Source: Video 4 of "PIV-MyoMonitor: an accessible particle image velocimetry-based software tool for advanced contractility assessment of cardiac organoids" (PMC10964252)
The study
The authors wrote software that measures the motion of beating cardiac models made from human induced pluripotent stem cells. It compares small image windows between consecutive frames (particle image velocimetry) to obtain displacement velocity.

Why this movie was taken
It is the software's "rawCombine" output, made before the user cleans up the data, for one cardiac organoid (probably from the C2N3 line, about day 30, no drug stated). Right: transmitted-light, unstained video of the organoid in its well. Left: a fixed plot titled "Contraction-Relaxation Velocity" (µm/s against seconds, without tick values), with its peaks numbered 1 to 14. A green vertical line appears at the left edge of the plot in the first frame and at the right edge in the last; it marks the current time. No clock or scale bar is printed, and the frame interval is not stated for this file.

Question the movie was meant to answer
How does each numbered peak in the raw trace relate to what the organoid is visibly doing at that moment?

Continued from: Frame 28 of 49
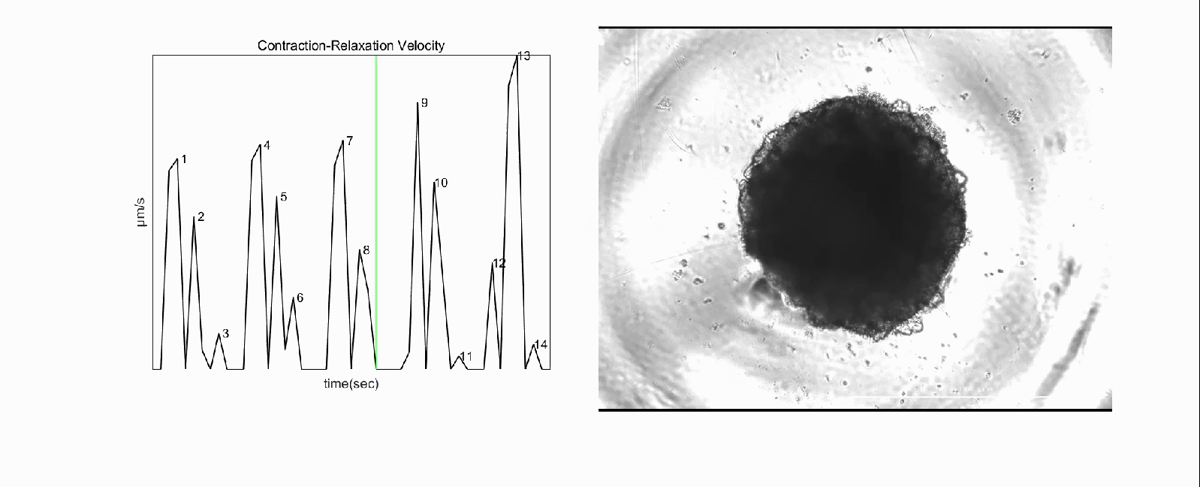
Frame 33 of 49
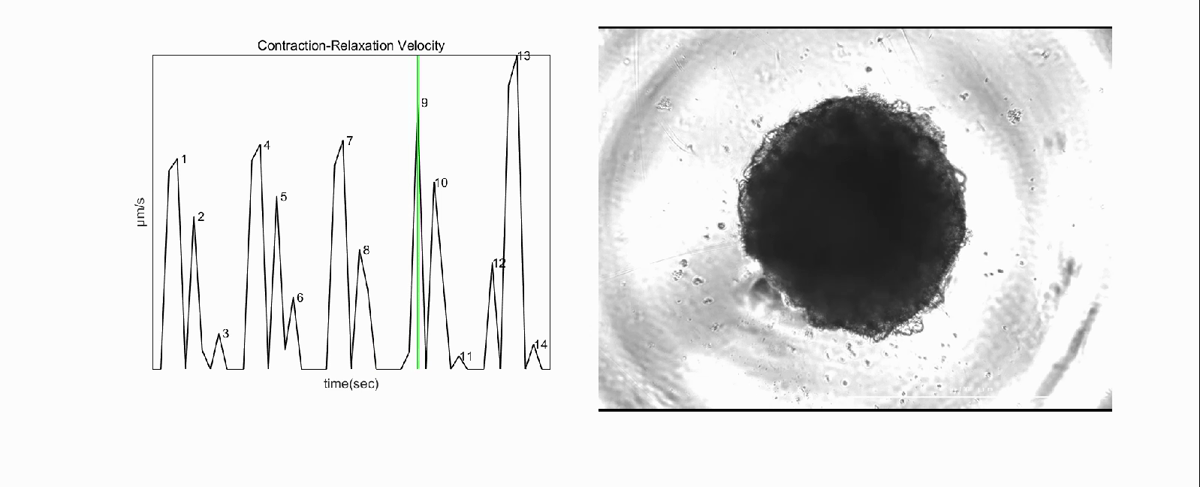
The organoid rests through the flat baseline and has just begun its fourth beat as the marker reaches peak 9, its first myocytes probably shortening. In the last step the right-hand side of the rim draws in slightly and slides upward while the left margin edges outward. This is the direction of the first tuck in earlier beats, at about a sixth of its size, so it is easily missed by eye.

This is a sharp test of the one-step offset. A tall peak over nearly still tissue cannot describe the step just completed, whereas the low foot before it matches this first slight movement. Peak 9 should therefore report the larger movement still to come.

The earlier beats showed no movement in the step before their tuck, so this onset falls slightly earlier relative to the camera. That fits a beat interval a little under ten frames, without requiring a changed contraction. A large movement should come next, then the return after peak 10.

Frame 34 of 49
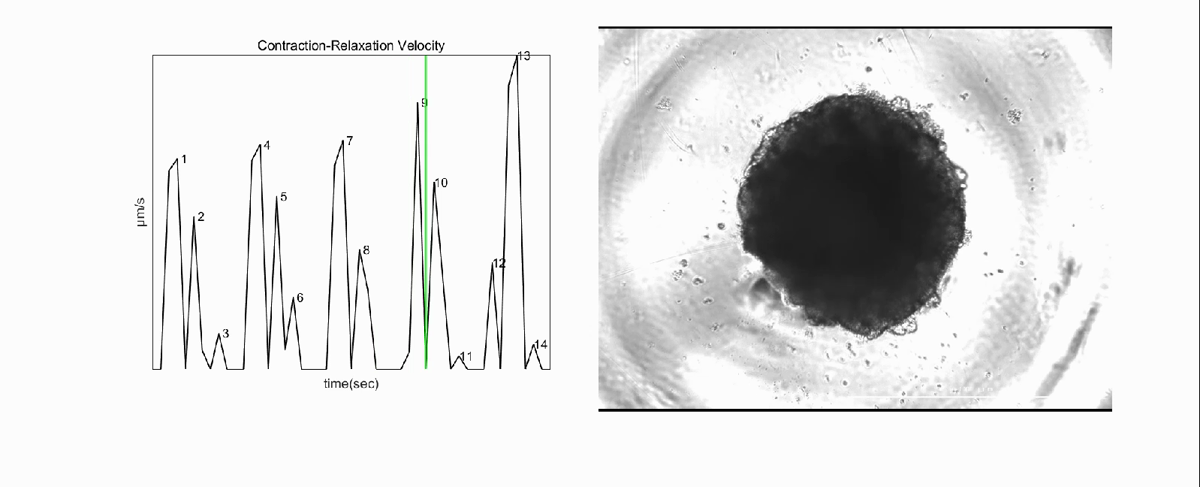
The organoid completes the rest of its fourth shortening in one frame interval and reaches a form between the tucked and second shapes of earlier beats. The upper-right small bulge reappears and the upper rim moves outward, while the lower rim with its bulges slides clearly leftward and inward. The full tuck was not caught. Because the first slight tuck was already visible in the previous step, a slightly earlier beat relative to the camera explains this more simply than faster contraction.

The large predicted movement arrives with the marker in the trough, so peak 9 describes it and the one-step offset gains strong support. Peak 9 is taller than 1, 4 and 7, but the rim on average moves hardly further than in a single earlier stage, since tuck and swing partly cancel at the upper right. Greater peak height therefore does not show a stronger beat.

The outlined area barely shrinks, and the left side edges upward and slightly outward, so turning or shifting contributes. Because the lower rim moves most, the earlier idea of a pivot at a lower contact point is weakened. The return should follow after peak 10.

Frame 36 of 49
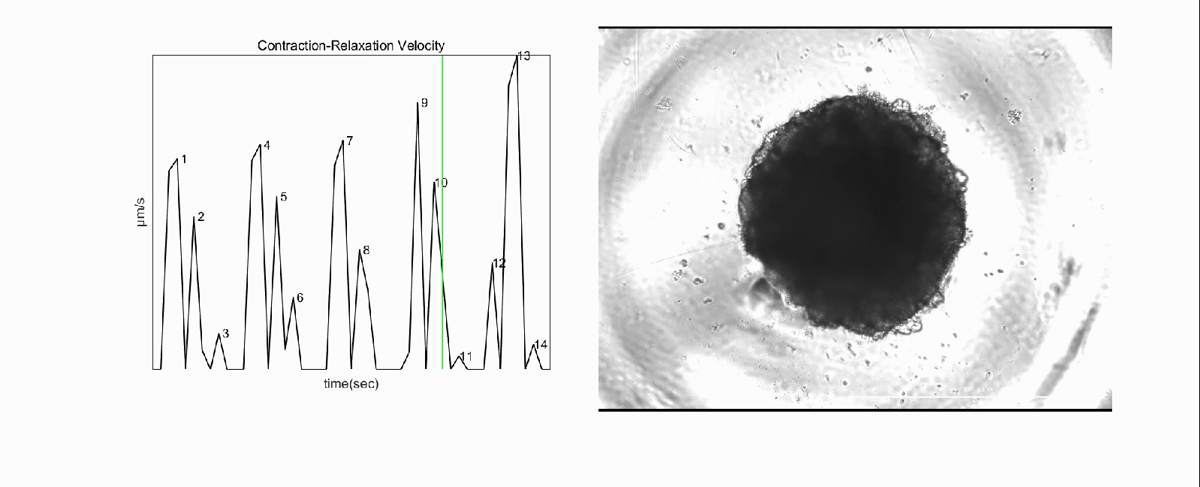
The organoid starts to return, so its fourth beat is probably entering relaxation as the myocytes clear calcium and lose tension. In the step after peak 10 the lower rim and its bulges slide clearly back to the right, reversing the previous slide, while the upper rim settles inward. Roughly a quarter of the displacement from rest remains, so relaxation is not complete. The one-step offset holds through four beats, with peak 10 describing this return.

The rim does not move at all while the marker climbs from the trough to peak 10. As before, this is probably a repeated camera frame rather than a hold at peak shortening: exact standstills have now recurred at three-frame spacing since the third beat's onset, some during rest and some between fast movements. The organoid therefore appears to pass from shortening to return between successive true images.

Motion mainly along the rim, with little change in outlined area, suggests untwisting, rolling or shifting back more than even expansion. The marker is now on peak 10's falling side, so a smaller further settling should follow.

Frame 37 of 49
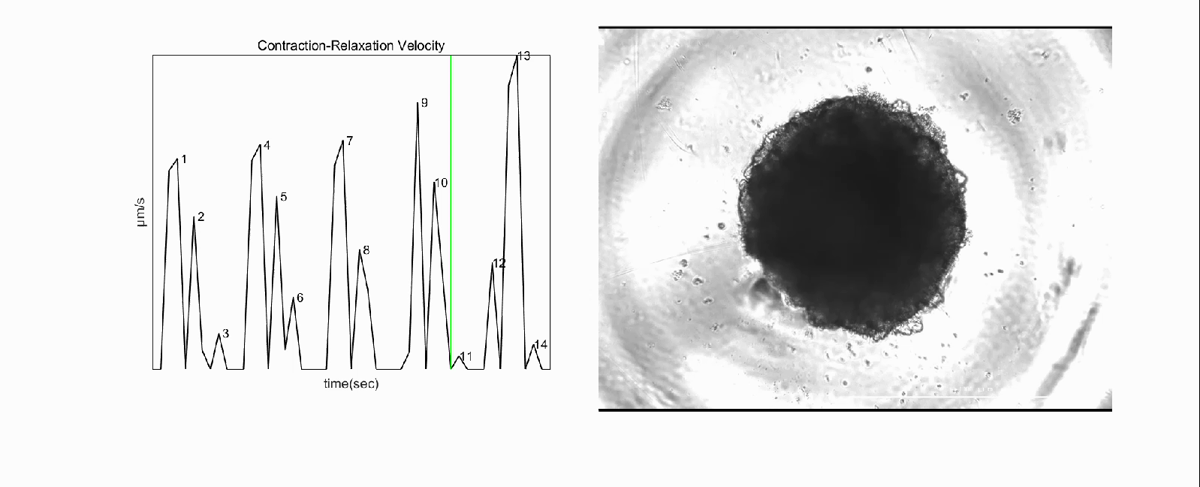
The organoid completes most of what remained of its fourth relaxation, as the last tension in its myocytes decays. The upper-right rim settles inward and the lower rim moves outward and slightly rightward, by about a quarter of one percent of the diameter, while nearby well debris stays put. The movement continues the direction of the previous step, about a third as large, and leaves the rim close to its resting form.

It matches the smaller movement predicted for peak 10's falling side, and the marker now reads near zero, so it supports the one-step offset. The return is spread over two steps this time because the camera caught it partway; the earlier onset of this beat changed where its images fall. Fine texture again changes over the whole picture, which probably adds to the plotted value. Elastic recoil or the final part of a small roll could produce the settling without slow calcium clearance.

The tissue should now be almost still until the fifth beat, with at most a faint tail at peak 11.

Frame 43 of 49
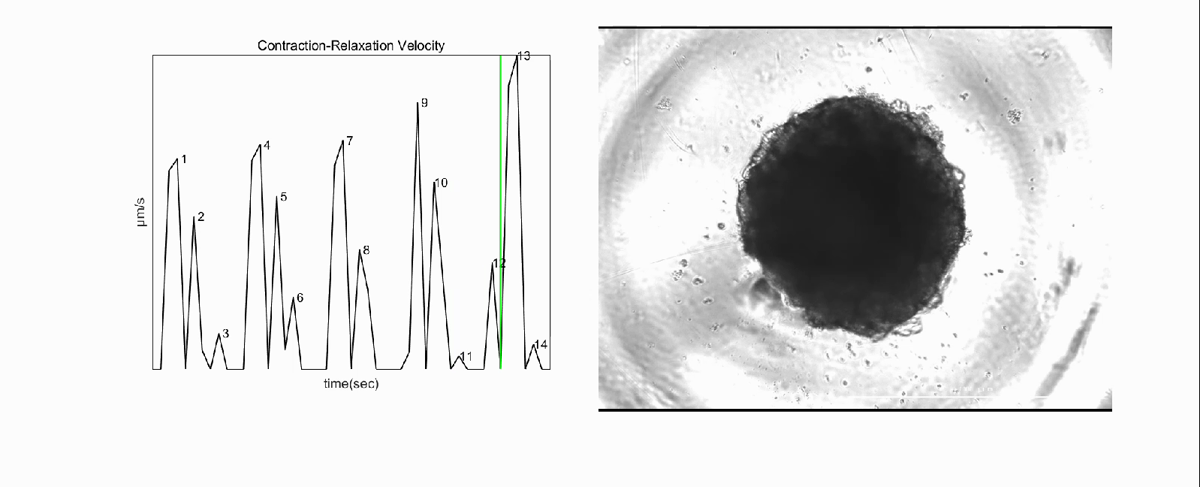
The organoid rests through most of this interval, then starts its fifth beat in the last step, its myocytes probably shortening together as calcium rises. A faint further settling, about 0.05% of the diameter, coincides with peak 11, so this tiny peak probably reports the end of the fourth relaxation. The rim then keeps its shape until the marker reaches peak 12. In the next step the upper-right margin tucks in and its notch deepens, and the left margin edges outward as the rim shifts leftward. This is the first shape of beats one to three, recovered after beat four skipped past it, but it has gone only about two-thirds as far.

The marker now sits in the trough, so peak 12 describes this tuck and the one-step offset holds again. Peak 12 is therefore contraction onset rather than an extra event, and its low height is partly explained by catching the tuck earlier in its course. Counting from beat four's first slight tuck, the onset comes ten frames later, and the four intervals average slightly under ten.

The trough predicts no movement in the next step. If that occurs with the tuck incomplete, it is likelier to be another repeated frame than a pause in the beat.

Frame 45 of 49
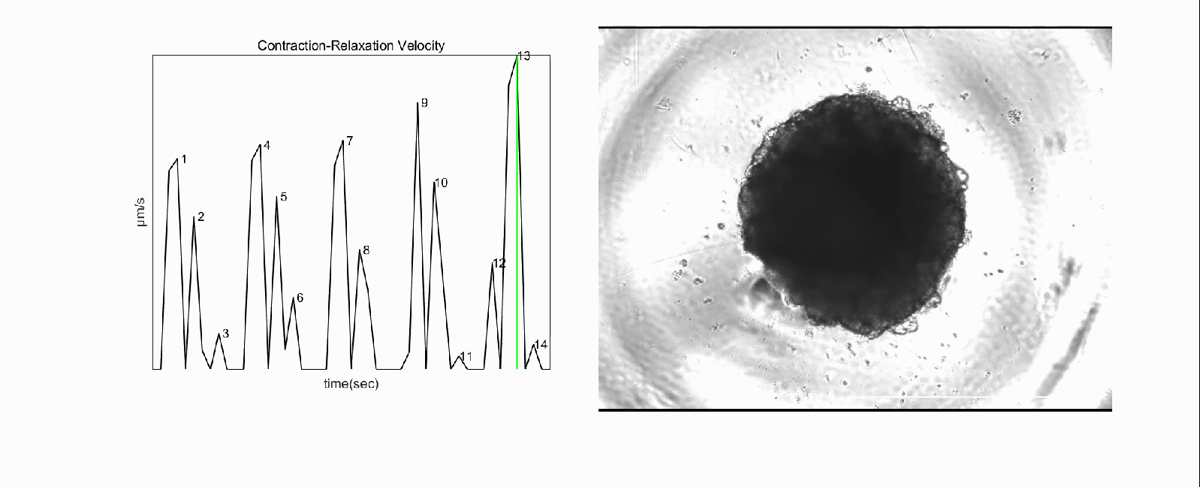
The organoid swings from its tucked shape into its second shape, completing the two-stage shortening of its fifth beat. In the second of these steps the upper-right small bulge reappears, the right-hand bulge moves outward, and the lower rim moves inward and slides leftward while the upper-left rises, so turning again accompanies shortening. The shoulder of peak 13 describes this swing.

In the first step the rim does not move at all, as the trough predicted. Tissue caught partway through an incomplete tuck would not be expected to stop dead, and this standstill falls exactly where the three-frame spacing of earlier ones would place it. It is therefore almost certainly a repeated camera frame. The near-zero trough between peaks 12 and the next shoulder is an effect of recording, and tuck and swing follow one another directly, as in beats one to three.

Peak 13 itself should describe the next step. If so, a large movement comes at once, probably the return, and the tallest peak would be relaxation rather than contraction.

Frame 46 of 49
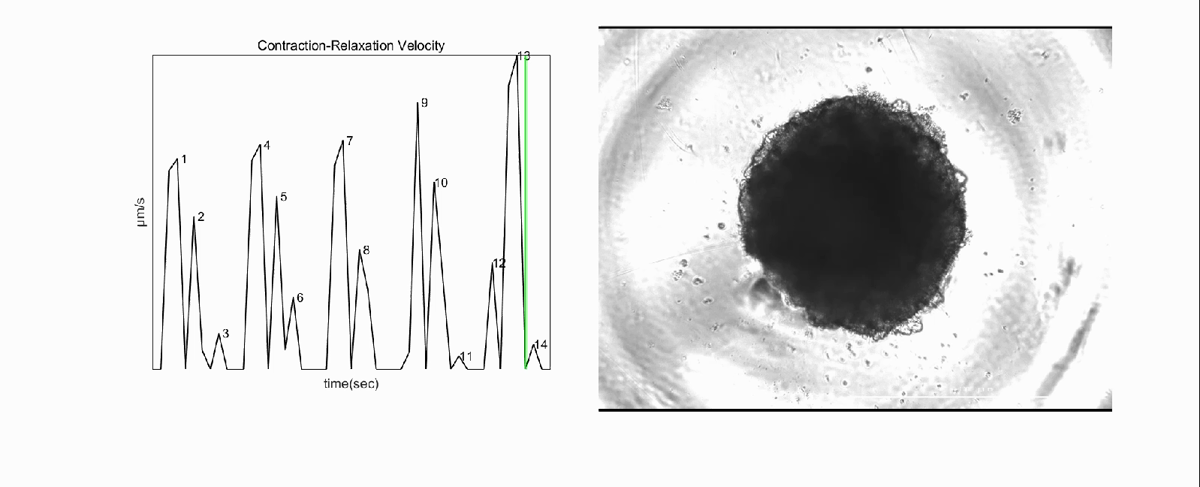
The organoid reverses its fifth beat, its myocytes probably losing tension as calcium is cleared. The upper-right rim settles and its small bulge fades, the top and upper-left margin drop, and the lowest rim and its bulges move outward and slide back to the right while well debris stays put. This is the familiar return, dominated by untwisting, shifting or rolling back, so peak 13 describes relaxation, as predicted. Scoring the tallest peak as contraction would be wrong, because the swing falls on its shoulder.

Nor is this the fastest movement. The rim moves slightly less than it did in the swing, although the peak stands higher than the shoulder. Fine texture changes over the whole picture in this step, as it has every ninth frame, so image refresh probably inflates peak 13.

The return follows the swing without a hold. Once repeated frames are discounted, that is also the order in the earlier beats: tuck, swing and return on successive true images in beats one to three. The beat has not changed its course. Little displacement from rest remains, so only slight settling should accompany peak 14.

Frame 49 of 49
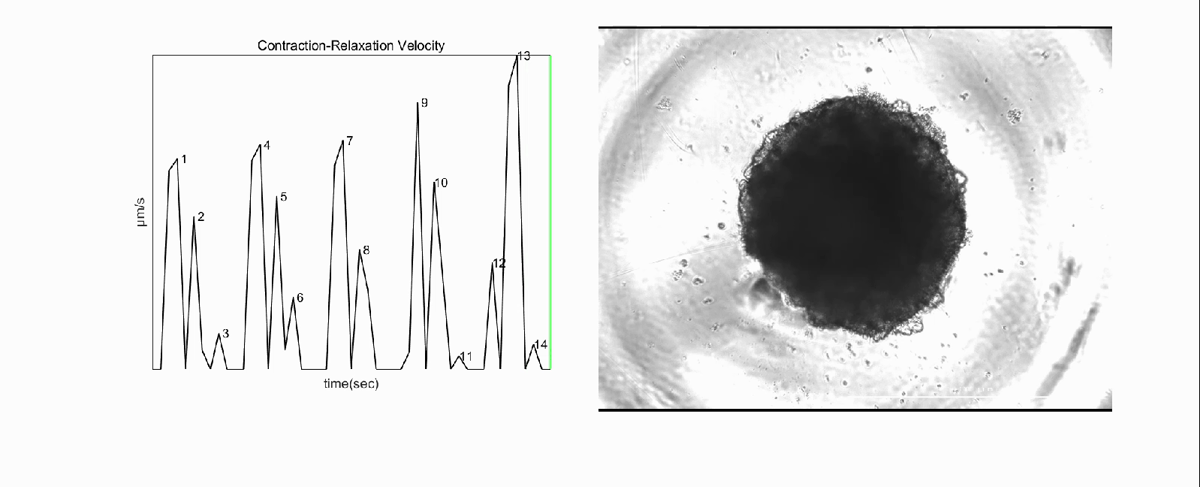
The organoid settles back to rest after its fifth beat, its myocytes presumably relaxed with low cytosolic calcium, and no sixth beat starts before the trace ends. The predicted slight settling does occur in the step after peak 14: the top moves inward and the lower rim outward by about 0.1% of the diameter, then by less. Peak 14 therefore reports the tail of relaxation and again fits the one-step offset. Peak 11 was a fainter example, whereas peaks 3 and 6 stand higher over less movement and coincide with whole-picture refreshes.

The 14 peaks therefore cover five visible beats. With the offset, the shoulders before 1, 4 and 7 report the first tuck, and those peaks the swing into the second shape; 9 combines most of both. Peaks 2, 5, 8, 10 and 13 report the return, and 12 the fifth tuck. My opening label of 1, 4, 7 and 9 simply as contractions was too firm, because the swing could include elastic recoil or rolling. Speed alone cannot settle that.

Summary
The organoid beats spontaneously. In such tissue, pacemaker depolarisation spreads through gap junctions, calcium triggers sarcomere shortening, and calcium removal permits relaxation. This unstained movie shows only the resulting motion of the rim.

Five beats begin in the steps ending at frames 4, 14, 24, 33 (slightly, then fully at 34) and 43, on average just under ten frames apart. Frame interval is unstated, so beat rate cannot be given. In beats one to three the upper-right rim tucks in while most of the rim shifts leftward by about 1% of the diameter. The tissue then swings into a second, slightly turned shape (frames 5, 15, 25) and returns mainly by frames 7, 17 and 27, with a small settling tail. Beat four is caught earlier, reaches an intermediate shape by 34 and returns by 36–37. Beat five tucks (43), swings (45) and returns (46). The apparent holds (5–6, 15–16, 25–26, 34–35) and the pause in beat five (43–44) show no motion at all and are probably repeated camera frames, which recur every third step from frame 22. The outlined area barely changes, so uneven shortening, elastic recoil and a sideways roll remain difficult to separate.

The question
The movie answers largely. Trace and rim motion match closely if each velocity describes the step after the marker's frame, and not otherwise. Large movements while the marker enters the trough (15, 25, 34), and near-stillness on reaching peak 9 (33), show this best.

Shoulders before 1, 4 and 7 then mark tucks, and those peaks the swings; 9 combines most of both. Peaks 2, 5, 8 and 10 mark returns, probably relaxation. Peak 12 is the fifth tuck (42–43), the shoulder of 13 the swing (44–45), and 13 the return (45–46). Peaks 11 and 14 report faint settling after a beat. Peaks 3 and 6 are probably artefacts: they stand over almost no motion and coincide with a whole-picture image refresh every ninth frame, which also inflates the falling sides of 8 and 10 and peak 13. The deep troughs inside each beat come from repeated frames. Fourteen peaks therefore represent five beats, and cleaning should remove 3 and 6 and not score 13 as contraction. Whether each swing is active contraction remains unresolved.

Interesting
First, the organoid goes out through a tuck and swing, but usually returns in one main step. This could reflect delayed activation across the tissue, or elastic twisting or rolling. The sequence is fairly certain in beats one to three, its cause uncertain. Fast calcium imaging with directional motion maps, before and after blocking myosin with a reversible inhibitor, would test this.

Second, peaks 1, 4, 7 and 9 rise, yet the rim moves almost equally far in each, so they do not show strengthening beats. A beat period slightly under ten frames shifts where the images fall within each beat. Tuck, swing and return occupy only about three true images; other authors recommend more than 70 frames per second for cardiac contraction [PMC5805275]. Faster uncompressed recording with frame timestamps would show whether any real hold exists at peak shortening.

Third, thin-walled bulges at the rim are carried along by each beat. They may be non-contractile, perhaps epithelial or epicardial-like, but their identity is speculative. Staining for troponin, WT1 and E-cadherin, with local calcium imaging, would show whether they contract or are pulled passively.

